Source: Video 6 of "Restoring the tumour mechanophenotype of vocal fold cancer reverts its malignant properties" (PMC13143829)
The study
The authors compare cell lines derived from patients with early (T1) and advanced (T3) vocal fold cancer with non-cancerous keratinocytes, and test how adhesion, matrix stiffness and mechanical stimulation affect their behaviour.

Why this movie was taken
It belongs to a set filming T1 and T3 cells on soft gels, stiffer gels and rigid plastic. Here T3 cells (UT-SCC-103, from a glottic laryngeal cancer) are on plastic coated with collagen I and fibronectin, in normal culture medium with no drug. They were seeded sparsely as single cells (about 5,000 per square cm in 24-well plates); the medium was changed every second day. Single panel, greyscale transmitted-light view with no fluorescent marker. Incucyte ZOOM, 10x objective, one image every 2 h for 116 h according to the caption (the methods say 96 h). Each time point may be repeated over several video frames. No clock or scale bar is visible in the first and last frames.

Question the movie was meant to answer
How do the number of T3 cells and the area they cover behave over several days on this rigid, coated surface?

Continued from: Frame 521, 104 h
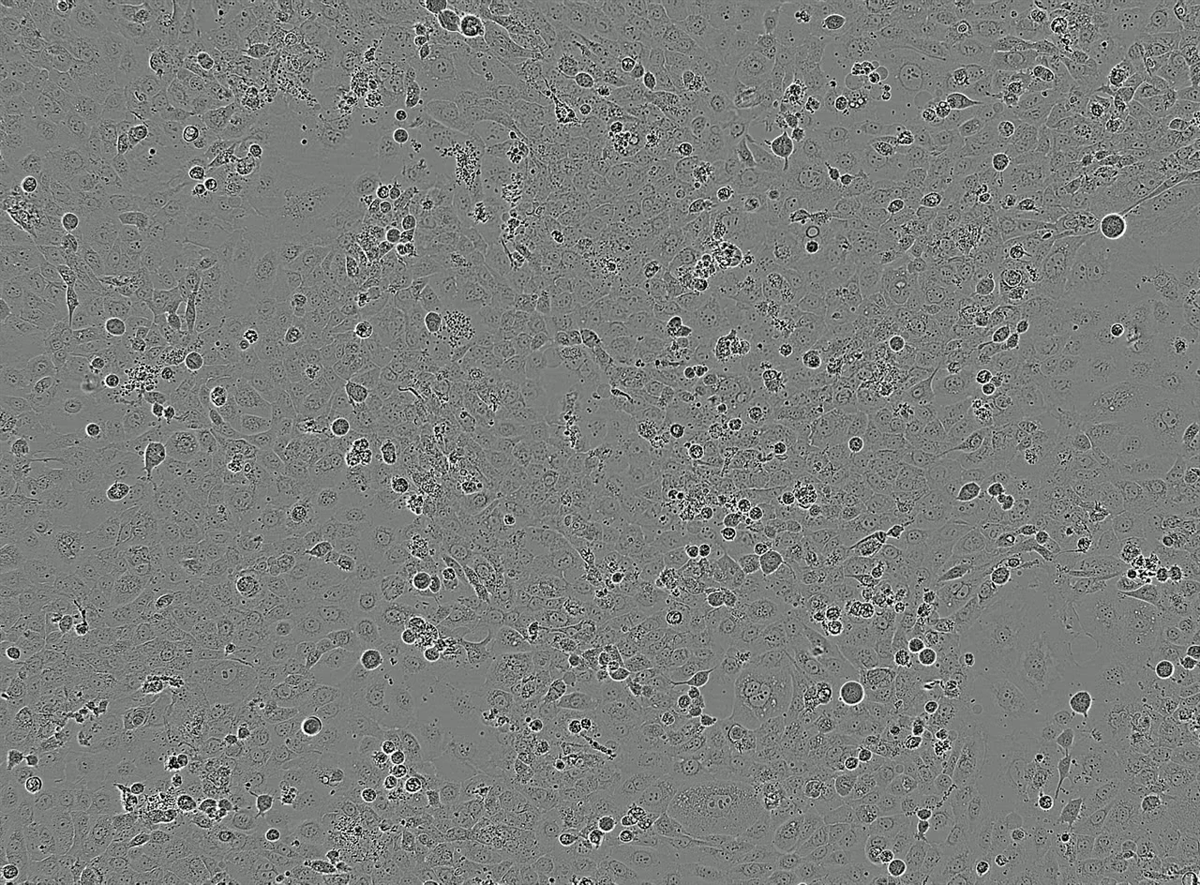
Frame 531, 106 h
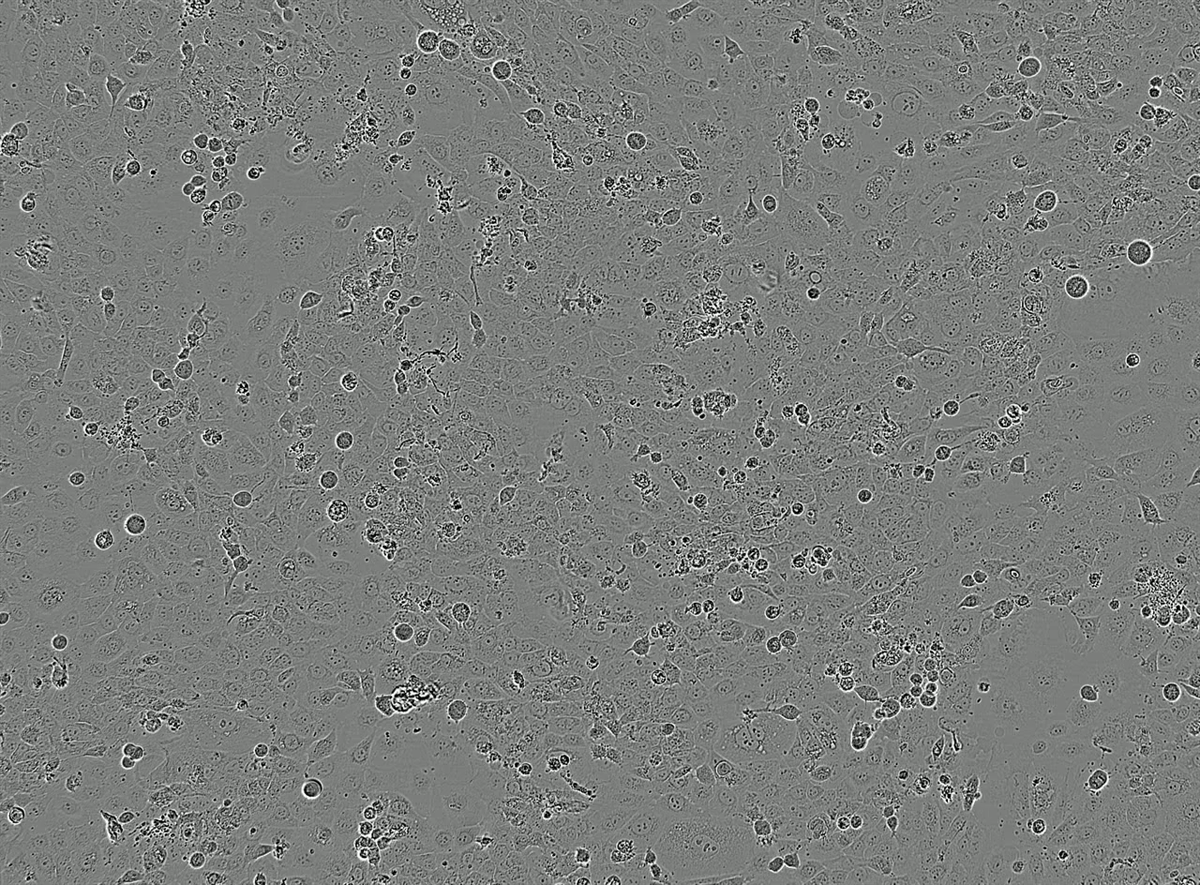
The T3 sheet stays nearly confluent and remains under tension, while many cells contract and some probably divide. Cells and debris left of centre again move left as those at far right move right. The opposing motion supports continued stretching, while the whole sheet keeps flowing downward by about a cell width.

On the left, two angular, tailed cells are replaced near their expected positions by smooth spheres, most simply early mitotic rounding. The large sphere beside the round giant cell gives way to a close, lumpy pair, as expected of division, though fragmentation could look similar. The round giant cell itself, which seems to hold two nuclei, stays flat and undivided. Another sphere, lower left, stays undivided.

At upper right, the giant sphere persists but its long process is much shorter, and a second large sphere appears nearby beside smooth, thinly covered ground. The wide separation makes a neighbour that rounded up likelier than a daughter.

The debris-laden cluster at lower left becomes compact and refractile, probably as dying cells lift off together, while spread neighbours remain around it.

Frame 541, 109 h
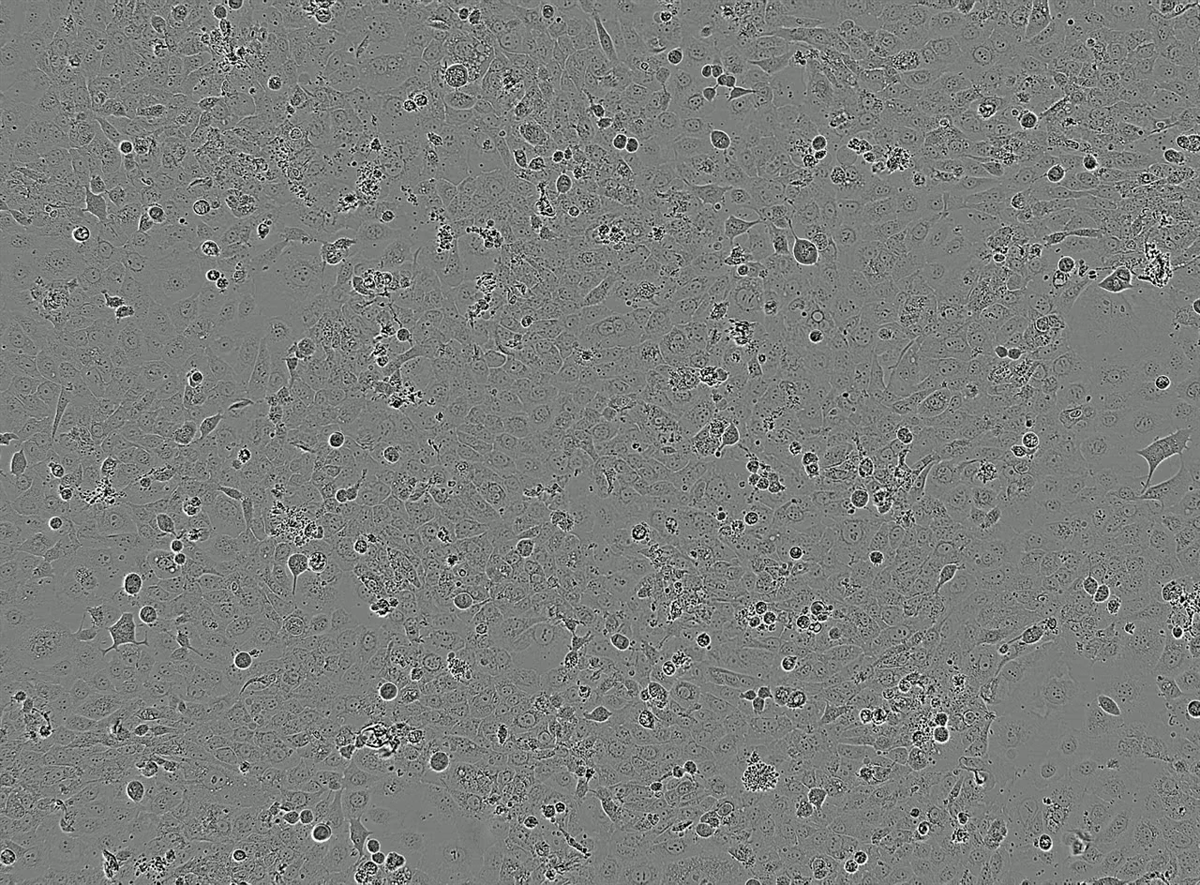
The T3 sheet stays nearly confluent while its unusually large cells meet different fates. The round giant cell right of centre, flat, undivided and apparently binucleate ever since 84 h, is gone; a compact granular rosette lies in its place among unchanged neighbours, so the giant cell has most simply died without dividing. Failed cytokinesis could have made it binucleate, but nothing here shows that.

At upper right the two giant spheres are gone as well. A granular burst lies where the process-bearing sphere should be, next to the remains of its process, so that cell probably died. An angular, two-lobed body lies between the two expected positions and may be the second sphere dividing or respreading. At far right, another large flat cell contracts into a star, through adhesion release or early rounding. A large sphere in the upper-central sheet trails long threads, probably retraction fibres of a mitotic cell.

At upper left the crowd of rounded cells thins, by respreading or loss. The compact debris cluster at lower left stays attached, so lift-off is incomplete. The sheet's downward flow continues at about a cell width or more per image, slower at far right.

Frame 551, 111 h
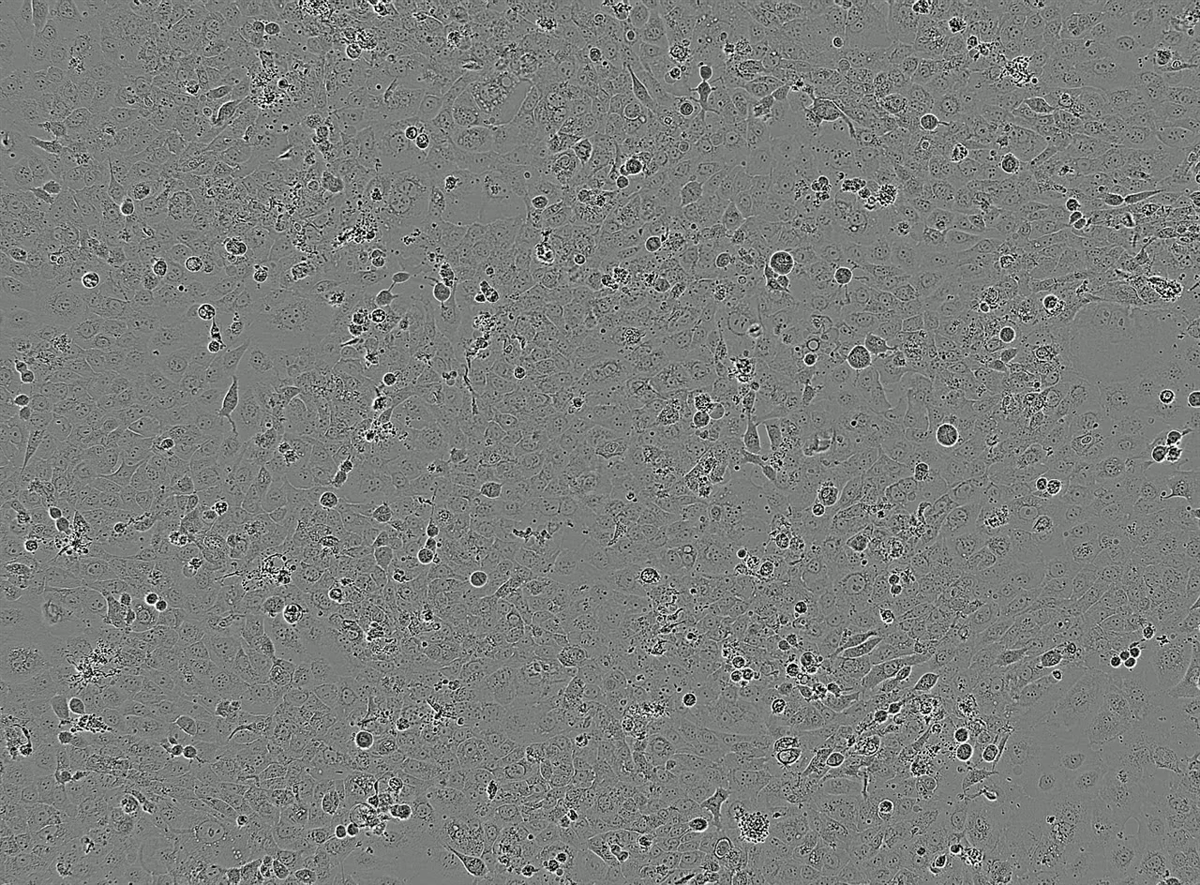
The T3 sheet stays nearly confluent, but contracted cells within it take different courses. On the lower left, a sprawling granular burst lies where the star-shaped cell should be after the local flow, so that cell probably died. At far right, the star-shaped cell gives way to a tight group of about three rounded cells, more consistent with early rounding followed by division, perhaps multipolar, though fragmentation could look similar.

Some rounding reverses: the tailed sphere on the left becomes flatter, probably respreading. Right of centre, two new large spheres stand where cells lay flat, suggesting fresh entry into mitosis; a third, above them, is probably the thread-bearing sphere of 109 h, now without its threads and still undivided. At upper right the two-lobed body has given way to flat cells, by respreading or loss.

The granular rosette persists, supporting death of the giant cell rather than transient contraction, while the lower-left debris cluster loosens into rounded bodies. The whole sheet again flows downward over the plate, about twice as far at the centre as at far right.

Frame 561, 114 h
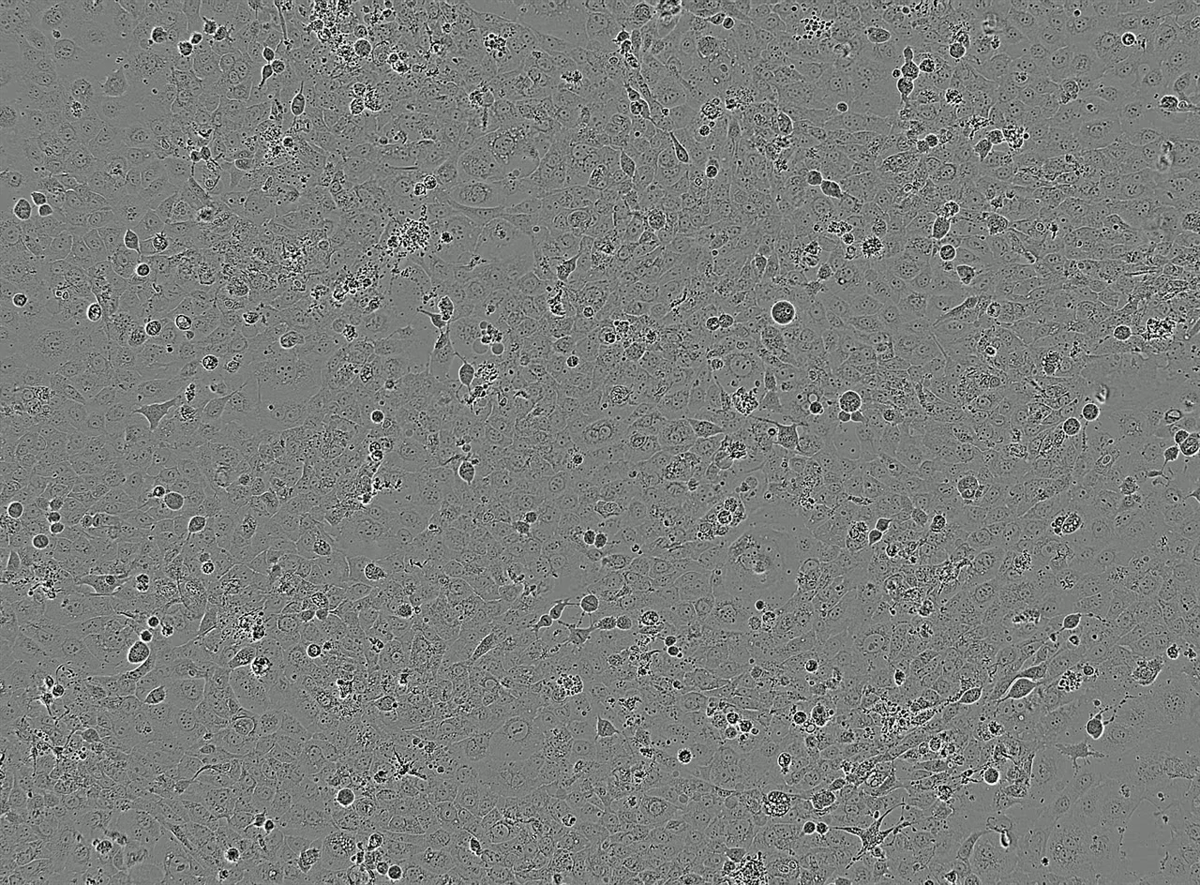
The T3 sheet stays nearly confluent while its cells keep entering and leaving the contracted state, with no wave of loss or gap opening. On the left, the tailed cell has merged into flat neighbours, so it probably did respread. Nearby, flat cells give way to a new star-shaped cell and smooth rounded cells, and a large sphere forms beside the small rounded pair farther down, most simply early mitotic rounding. Fresh star-shaped contraction also appears at lower right and below the centre.

The large spheres differ: two right of centre remain undivided, the lower one two images after flat cells lay there and the upper probably round for as long, whereas a lobed cluster lies near where the third should be. That cluster could be a multipolar division or fragmentation.

In the upper centre, left of the midline, a large flat cell gives way to a sprawling granular burst without a rounded stage being caught, probably another big cell dying. The lower-left burst and the granular rosette persist, supporting death. The burst moves left while cells right of centre shift right, so the sheet still stretches sideways as it flows downward by more than a cell width.

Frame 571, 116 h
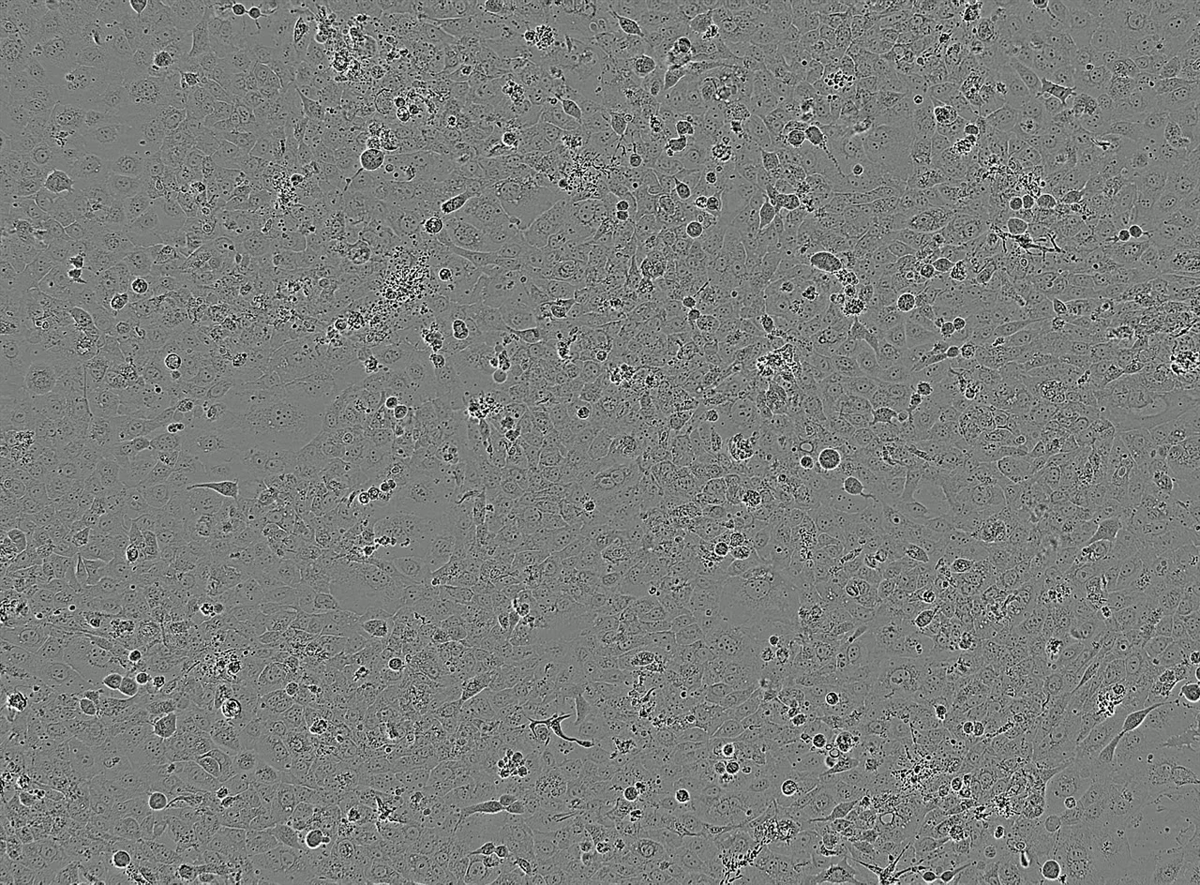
The T3 sheet ends nearly confluent, with death and renewed rounding continuing inside it. Of the two undivided spheres right of centre, the upper is replaced near its expected position by a sprawling granular burst, so it probably died, perhaps during a stalled mitosis. That weakens my reading of such spheres as cells about to divide; the lower one remains round and undivided. Another granular burst appears in the upper centre where cells lay flat, and a small smooth opening beside it becomes clearer, perhaps as neighbours retract.

Left of centre, the tailed cells bridging a thin patch disappear and a lobed rounded cell lies near their place, consistent with division. New branched, contracted bodies appear below the centre and at upper right. Central debris again moves left while far-right cells move right, so stretching continues.

Covered area has risen to a near plateau since early filming, but crowding and debris prevent a reliable live-cell count.

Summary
T3 carcinoma cells colonise the rigid, ligand-coated plastic by spreading, crawling and probably dividing, while cell-cell contacts gather them into a sheet that can still rearrange. At 0 h, about 20 h into filming, they are attached single cells and small islands on mostly bare substrate. (Images are 2 h apart, so 0-116 h on the labels is about 94 h.) Islands converge and fuse by about 27-39 h, although death creates a large debris patch in the right-hand sheet at 22-30 h. From 44 to 74 h, expansion outpaces visible loss and the islands become a broad connected epithelium. Collective movement closes the lower-left gap, mostly between 69 and 82 h, and the central-right pocket at 86-94 h, too fast for local division alone. After about 82 h the whole sheet starts to flow downward over the plate, reaching roughly a cell width every 2 h after 96 h. It stays nearly confluent, with small openings, while its cells keep rounding, respreading, apparently dividing and dying. Integrin adhesion, actomyosin pulling and cadherin coupling probably drive this behaviour, but none was labelled.

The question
The movie answers this partly. Covered area clearly rises, from about 22% at 0 h to 37% at 30 h, 53% at 44 h, 70% at 59 h and 86% at 74 h, and reaches a plateau at 97% or more from about 89 h. Cell number also clearly rises: the 74 h frame holds many more spread cells than the 0 h frame, and repeated rounding into pairs supports division. After about 94 h the net change in live cells is unclear, because crowding, debris and unresolved rounding prevent a reliable count, and because the flow carries cells in at the top and out at the bottom over more than half the field's height. In the companion movies at the same stage, one field each, T3 cells on a 0.5-kPa gel with the same coating end at only about 22% cover and T1 cells on this plastic at about 63%. That fits growth depending on rigidity and tumour stage, but single fields cannot establish it.

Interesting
Death persists inside a growing, mostly spread sheet, beginning in a dense patch while bare substrate remains. It could reflect local crowding, genome instability or extrusion. I am confident of substantial death, but not of its cause or rate. Caspase-3/7 and membrane-integrity dyes, tracked against local density, would test this.

Giant cells and large spheres meet different fates. Some spheres seem to split, sometimes into several bodies; an apparently binucleate giant cell stays flat from 84 to 106 h and is a granular rosette at 109 h, and one long-lived sphere is followed by a burst at 116 h. Multipolar mitoses occur in other head and neck tumour lines (PMC2376110), so polyploidy with multipolar or stalled mitosis is possible; my confidence is low to moderate because 2 h sampling loses lineages. Fluorescent histone and tubulin, imaged every few minutes, would settle it.

The sheet flows fastest once it is confluent, so it is not jammed. I am confident that the flow is real, because marks fixed to the vessel stay put while the cells move past them, faster at the centre than at far right. Its cause is a guess: active crawling, or pulling by tissue outside the field. Stitched whole-well imaging with velocity mapping, combined with E-cadherin depletion or myosin inhibition, would separate these.

